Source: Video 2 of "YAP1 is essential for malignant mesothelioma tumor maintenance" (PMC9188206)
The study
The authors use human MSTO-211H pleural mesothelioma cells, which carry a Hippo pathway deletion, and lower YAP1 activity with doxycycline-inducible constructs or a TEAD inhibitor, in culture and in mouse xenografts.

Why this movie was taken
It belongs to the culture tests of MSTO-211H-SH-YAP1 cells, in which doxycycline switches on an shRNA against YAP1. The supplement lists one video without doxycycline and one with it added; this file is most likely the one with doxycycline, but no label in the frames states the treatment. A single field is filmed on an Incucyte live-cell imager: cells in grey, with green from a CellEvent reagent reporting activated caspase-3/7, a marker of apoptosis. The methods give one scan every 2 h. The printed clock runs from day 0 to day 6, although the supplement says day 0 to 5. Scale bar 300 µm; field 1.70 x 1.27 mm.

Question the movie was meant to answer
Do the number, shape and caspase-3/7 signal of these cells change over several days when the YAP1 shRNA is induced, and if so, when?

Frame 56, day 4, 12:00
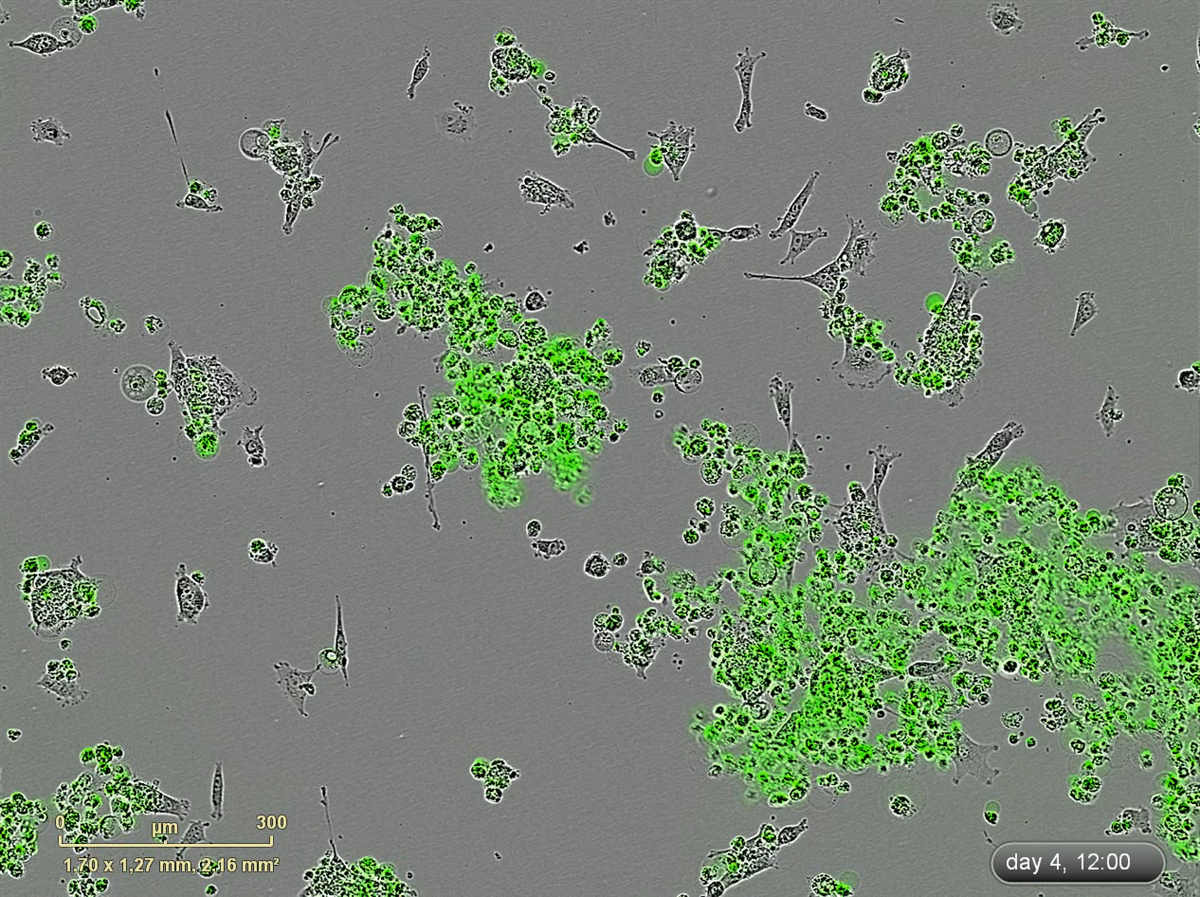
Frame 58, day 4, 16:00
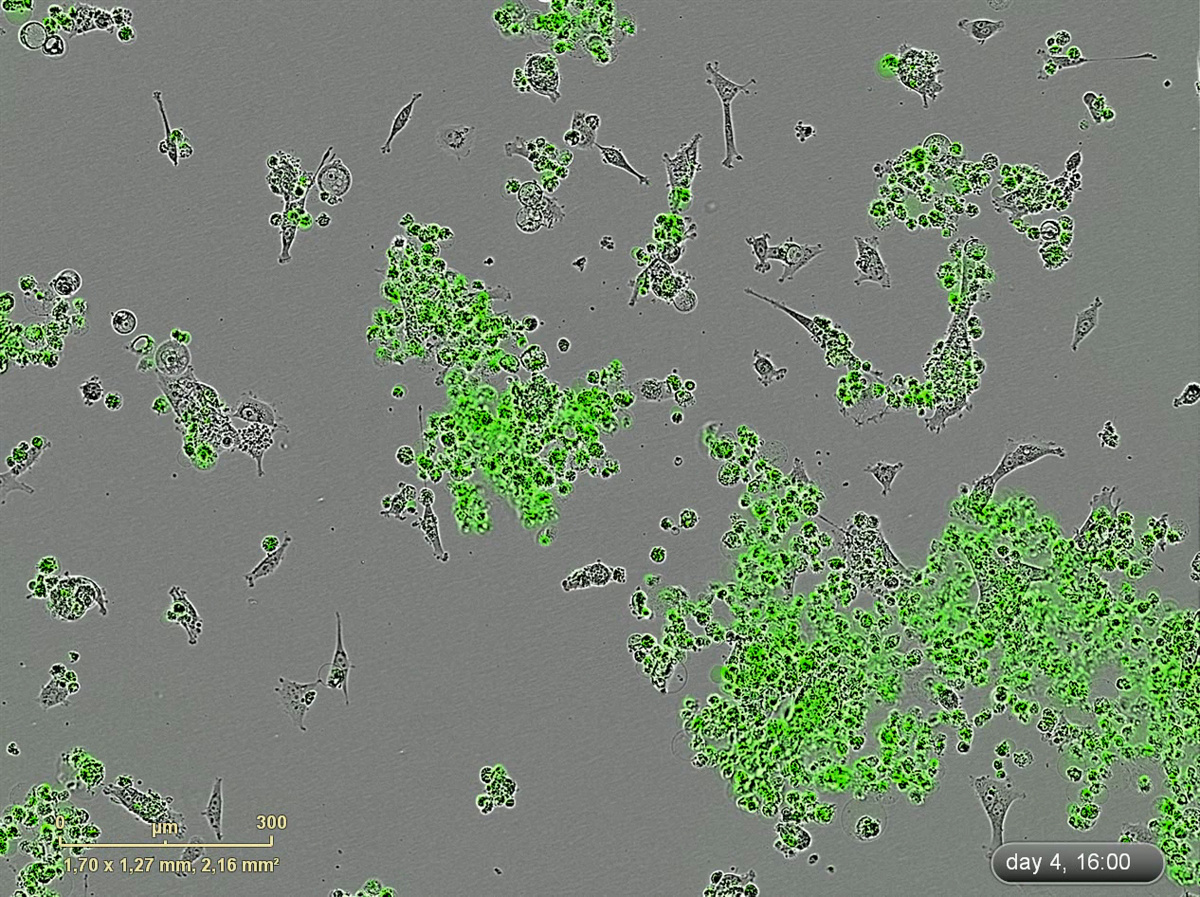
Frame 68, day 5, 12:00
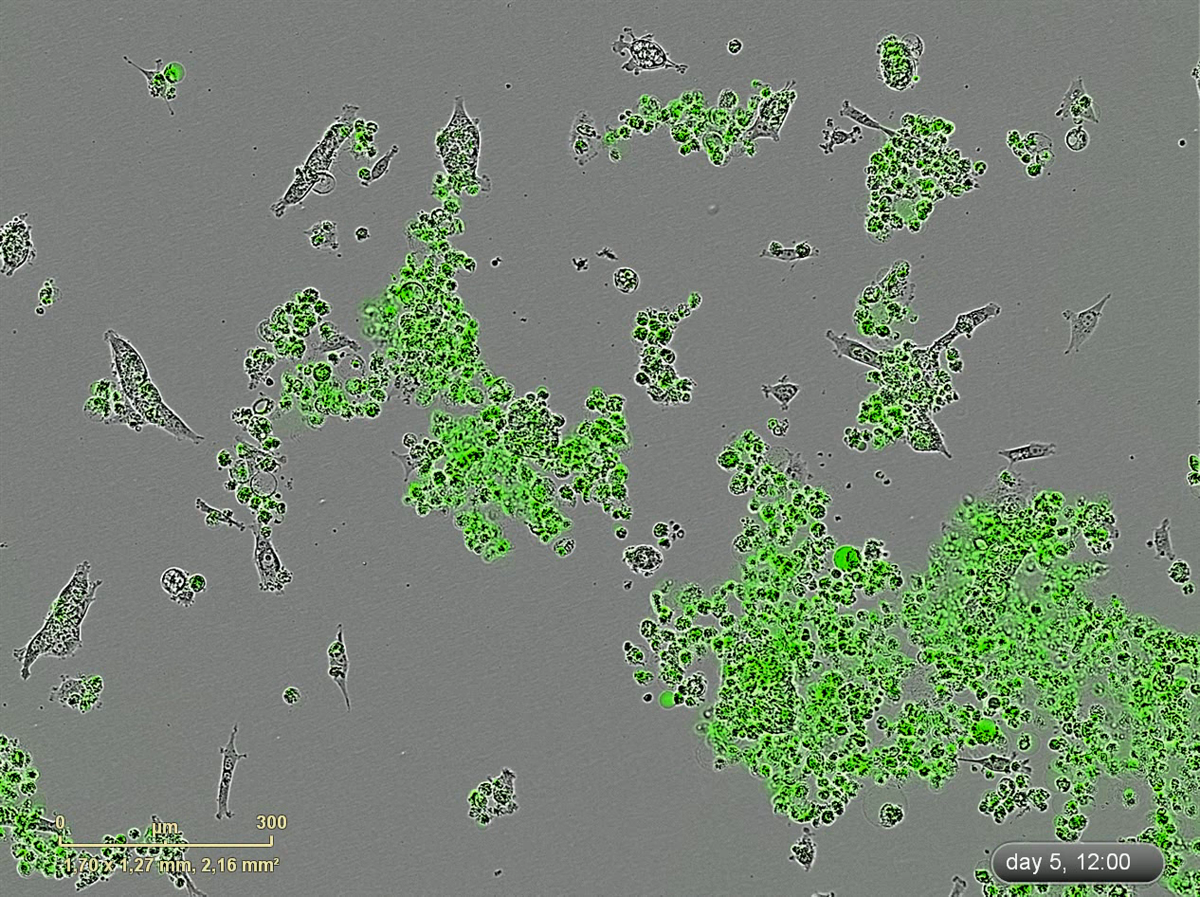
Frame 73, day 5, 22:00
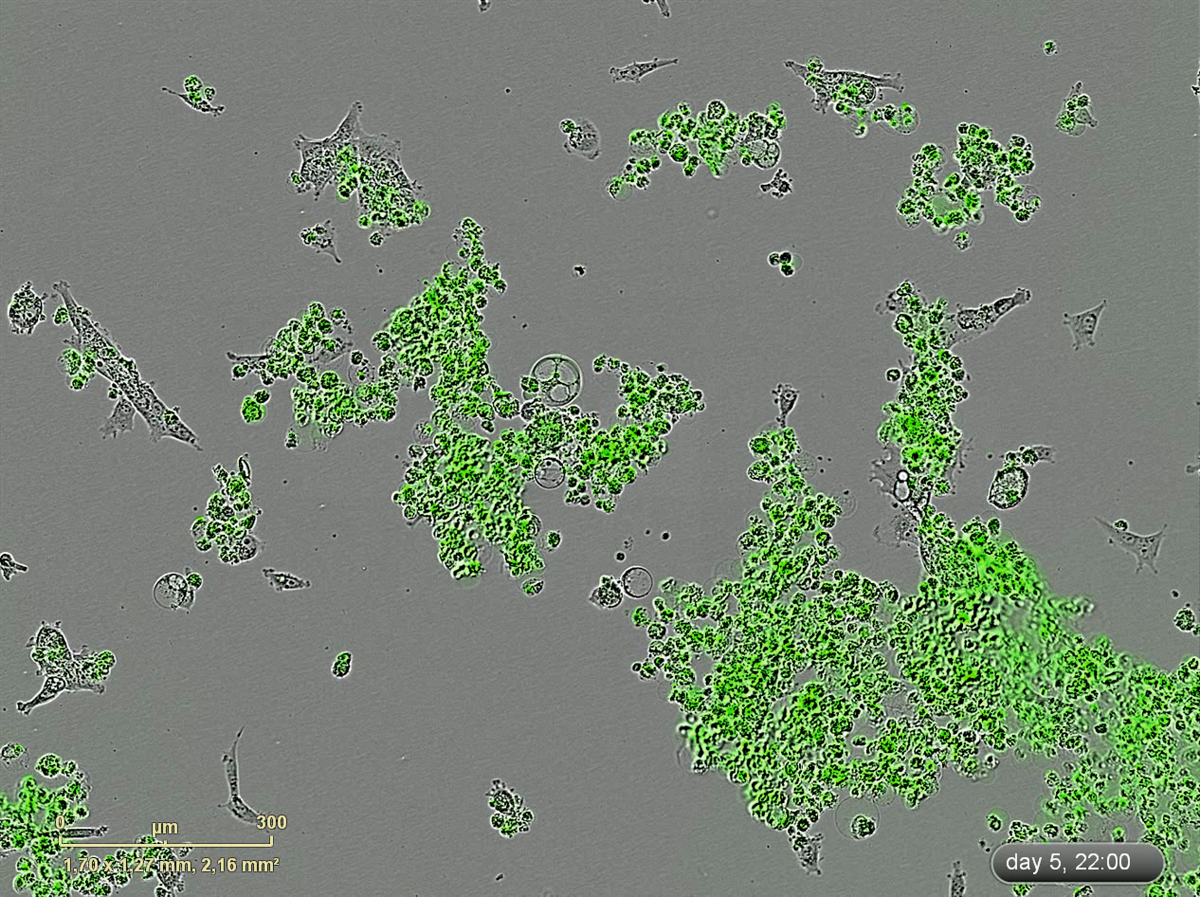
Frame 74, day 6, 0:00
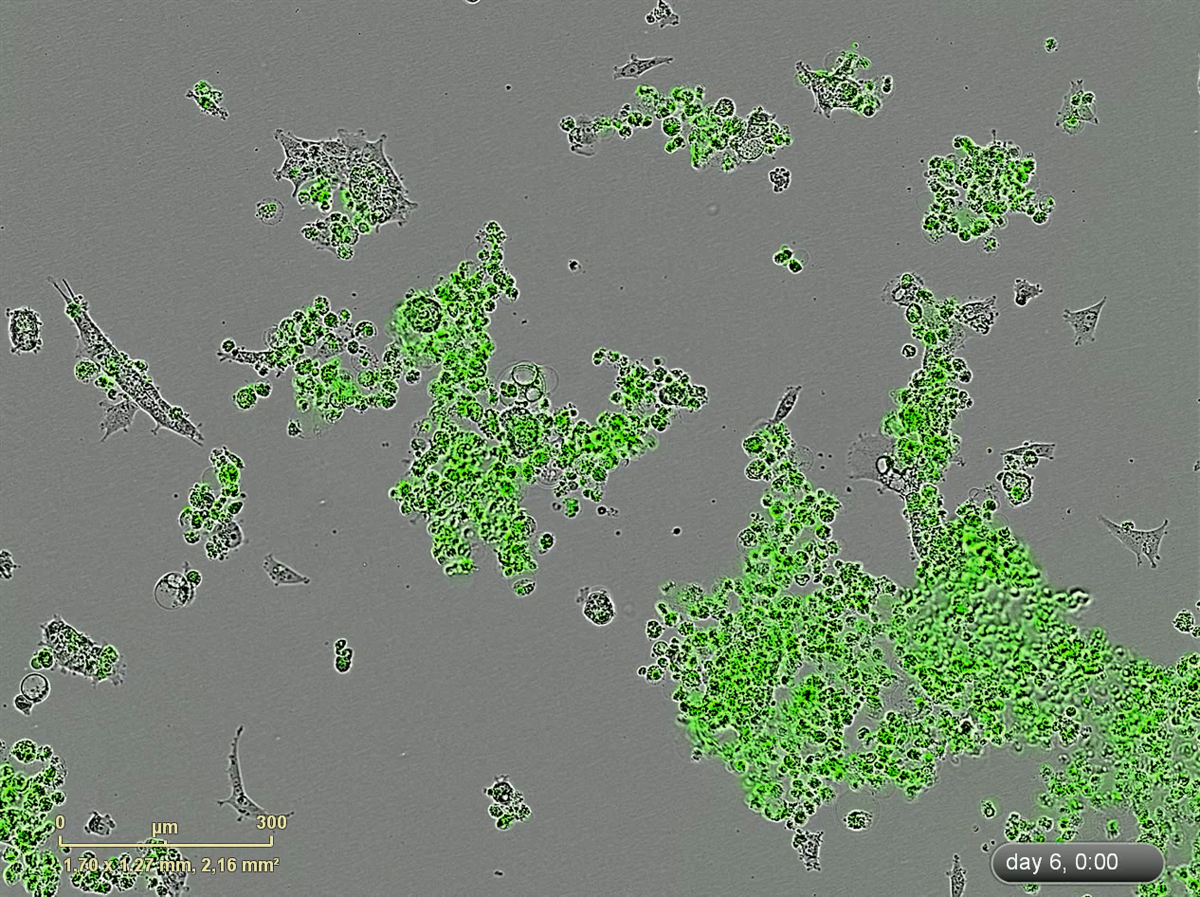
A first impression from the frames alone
A very large balloon with almost no reporter appears within hours, then gives way to a smaller granular body. Seen: no balloon at this spot in frame 69. In frame 71 a smooth, nearly reporter-free sphere roughly 110 µm wide sits there, with granular contents gathered at its lower-left edge. By frame 73 it is gone, and a compact vesicular body about half that width, with some caspase signal, lies within a few tens of µm. Established: membranes stretch only a few percent before rupture, so real swelling needs stored or added membrane. Inference: a true sphere this size has a surface near 40,000 µm2, several times what one ordinary spread cell plausibly carries. The source may be a giant, polyploid or fused cell, a cell with massive vacuole-to-membrane exocytosis, or a blister flattened on the substrate. The smaller body may be the balloon deflated rather than burst, which would differ from simple terminal lysis. Arrival of a floating balloon between scans is the main alternative.

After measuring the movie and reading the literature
A giant cell balloon drifts in, then deflates
A balloon-like body about 0.11 mm wide did not swell up on the spot but floated in with small cells stuck to it, and within 2 h its place was taken by a body about half as wide with the same kind of stuck cells, most simply the same balloon deflated (one event).

What cannot be tested comes first: this is one event, filmed every two hours, with no membrane, nuclear or permeability marker. The match between frames is made by eye.

Late in the film of mesothelioma cells that most likely carry an induced YAP1 knockdown, a clear round body 113 µm wide sits beside the dead mass in frame 71, nearly free of caspase reporter. The first reader asked whether a cell had inflated there within hours.

It had not, at least not there. In frame 70 a balloon of 109 µm is cut by the top edge, about 670 µm away; it is gone from there in frame 71. It bears three small cells on one side and a granular crescent on the other, and turned by a quarter it looks like the frame-71 balloon. The neighbouring spindle cell has no green cell on it in frames 68-70 and has one from 71 on. So the body drifted in and rolled. This meets the first reader's own refuting test. How and when it grew was not filmed.

The second half holds better. In frame 72 a vesicular body of 62x43 µm lies in the same place with stuck cells still at its upper end. No large balloon is seen elsewhere in frame 72, and no such free body in frame 71. The simplest reading is that the balloon emptied without breaking apart. Against making this a rule, the only other balloon I could follow swells from 45 to 68 µm over three intervals before its outline changes.

Green then rises once, between frames 72 and 73, at unchanged size, and not further. It comes from a single patch of 16-19 µm, so a small dead cell on the body explains it about as well as apoptosis of the body itself. I no longer claim the order "collapse first, caspase later" as shown.

Smaller vacuolated balloons occur without doxycycline, so they are not a product of YAP1 loss; I could not count them.

The paper speaks only of apoptosis and shows end-point stills. The nearest print is the giant vacuole of suspended MCF-10A cells, caspase-negative and broken up into smaller vacuoles after reattachment. Methuosis and merging vacuoles in mesothelioma are also known. Left as new are the size, the cell type and the speed, in one case.

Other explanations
1. Swelling in place from a cell at the edge of the mass (first reader's main reading): about 4%. For: a small blistered cell on the edge in frame 70. Against: that cell is still beside the balloon in 71; frame 70 holds the matching balloon.
2. Thin blister flattened on the substrate: about 3%. Against: it moved about 670 µm and turned with its satellites. No z data.
3. Balloon left or burst and an unrelated body took its place: about 20%. For: bodies move hundreds of µm between scans. Against: same satellites, same place, neither partner seen elsewhere in the field; the field edge is open, though.
4. Secondary-necrotic ballooning of a dead cell: about 25%. For: many dead cells here carry pale blisters; reporter can leak out. Against: near absence of reporter in the balloon, intact-rimmed body afterwards.
5. Caspase patch is a stuck dead cell: about 55%. For: single patch of 16-19 µm, no further rise; dead cells already stuck to this object. Against: it lies inside the outline, and none so bright is seen on the balloon.
6. Multicellular hollow cyst: about 10%; thin walls would not be resolved.
7. Air bubble, debris or optical artefact: about 2%. Against: internal granules and vesicles, attached cells.

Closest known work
Nearest: PMC11542918 (opened). Suspended MCF-10A cells form one giant vacuole filling almost the whole cytoplasm, lack cleaved caspase-3, and after reattachment the vacuole gradually breaks up into smaller ones that disappear. Same: unattached, caspase-low, mostly one cavity; after contact the cavity is replaced by a granular, vesicular body. Differs: actin drug, secretory-tissue epithelia, cells of ordinary size (10-20 µm scale bars), return to spreading and survival. What is left as new here: size about 110 µm, mesothelioma cells, no actin drug stated, loss of most apparent volume in under 2 h, no spreading, and possibly caspase afterwards.
PMC3118192 (opened): methuosis; vacuoles merge, cells round, detach and rupture; some caspase activation. Differs: ends in rupture.
PMC6764980 (opened): PFKFB3 loss gives merging vacuoles, methuosis and apoptosis in mesothelioma lines H28 and EMMeso. Not MSTO-211H in the passages read, no deflation followed.
PMC10657445 (opened): swelling activates NINJ1 and membrane permeabilisation; bears on rival 4.
PMC5216131, PMC8261248 (abstracts only): secondary necrosis; fluid uptake and methuosis.

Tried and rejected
Withdrawn after the last checks: my reading that caspase signal keeps rising through frame 74. Summed green is flat between 73 and 74 (19730, 18791). Two automatic ring searches did not rank the known frame-71 balloon among their hits, so there is no census and no claim about maximum size in the control. First circle fit of the frame-70 balloon (95 µm) locked on an inner edge; replaced by an outer-edge fit (109 µm). First body segmentation merged satellites; replaced. The 79-88 µm balloons of frames 31-33 could not be followed, they move too far between scans. The second balloon's green values include a stuck green cell and are not used. Searches for deflating giant vacuolated cells gave no match to the full sequence.

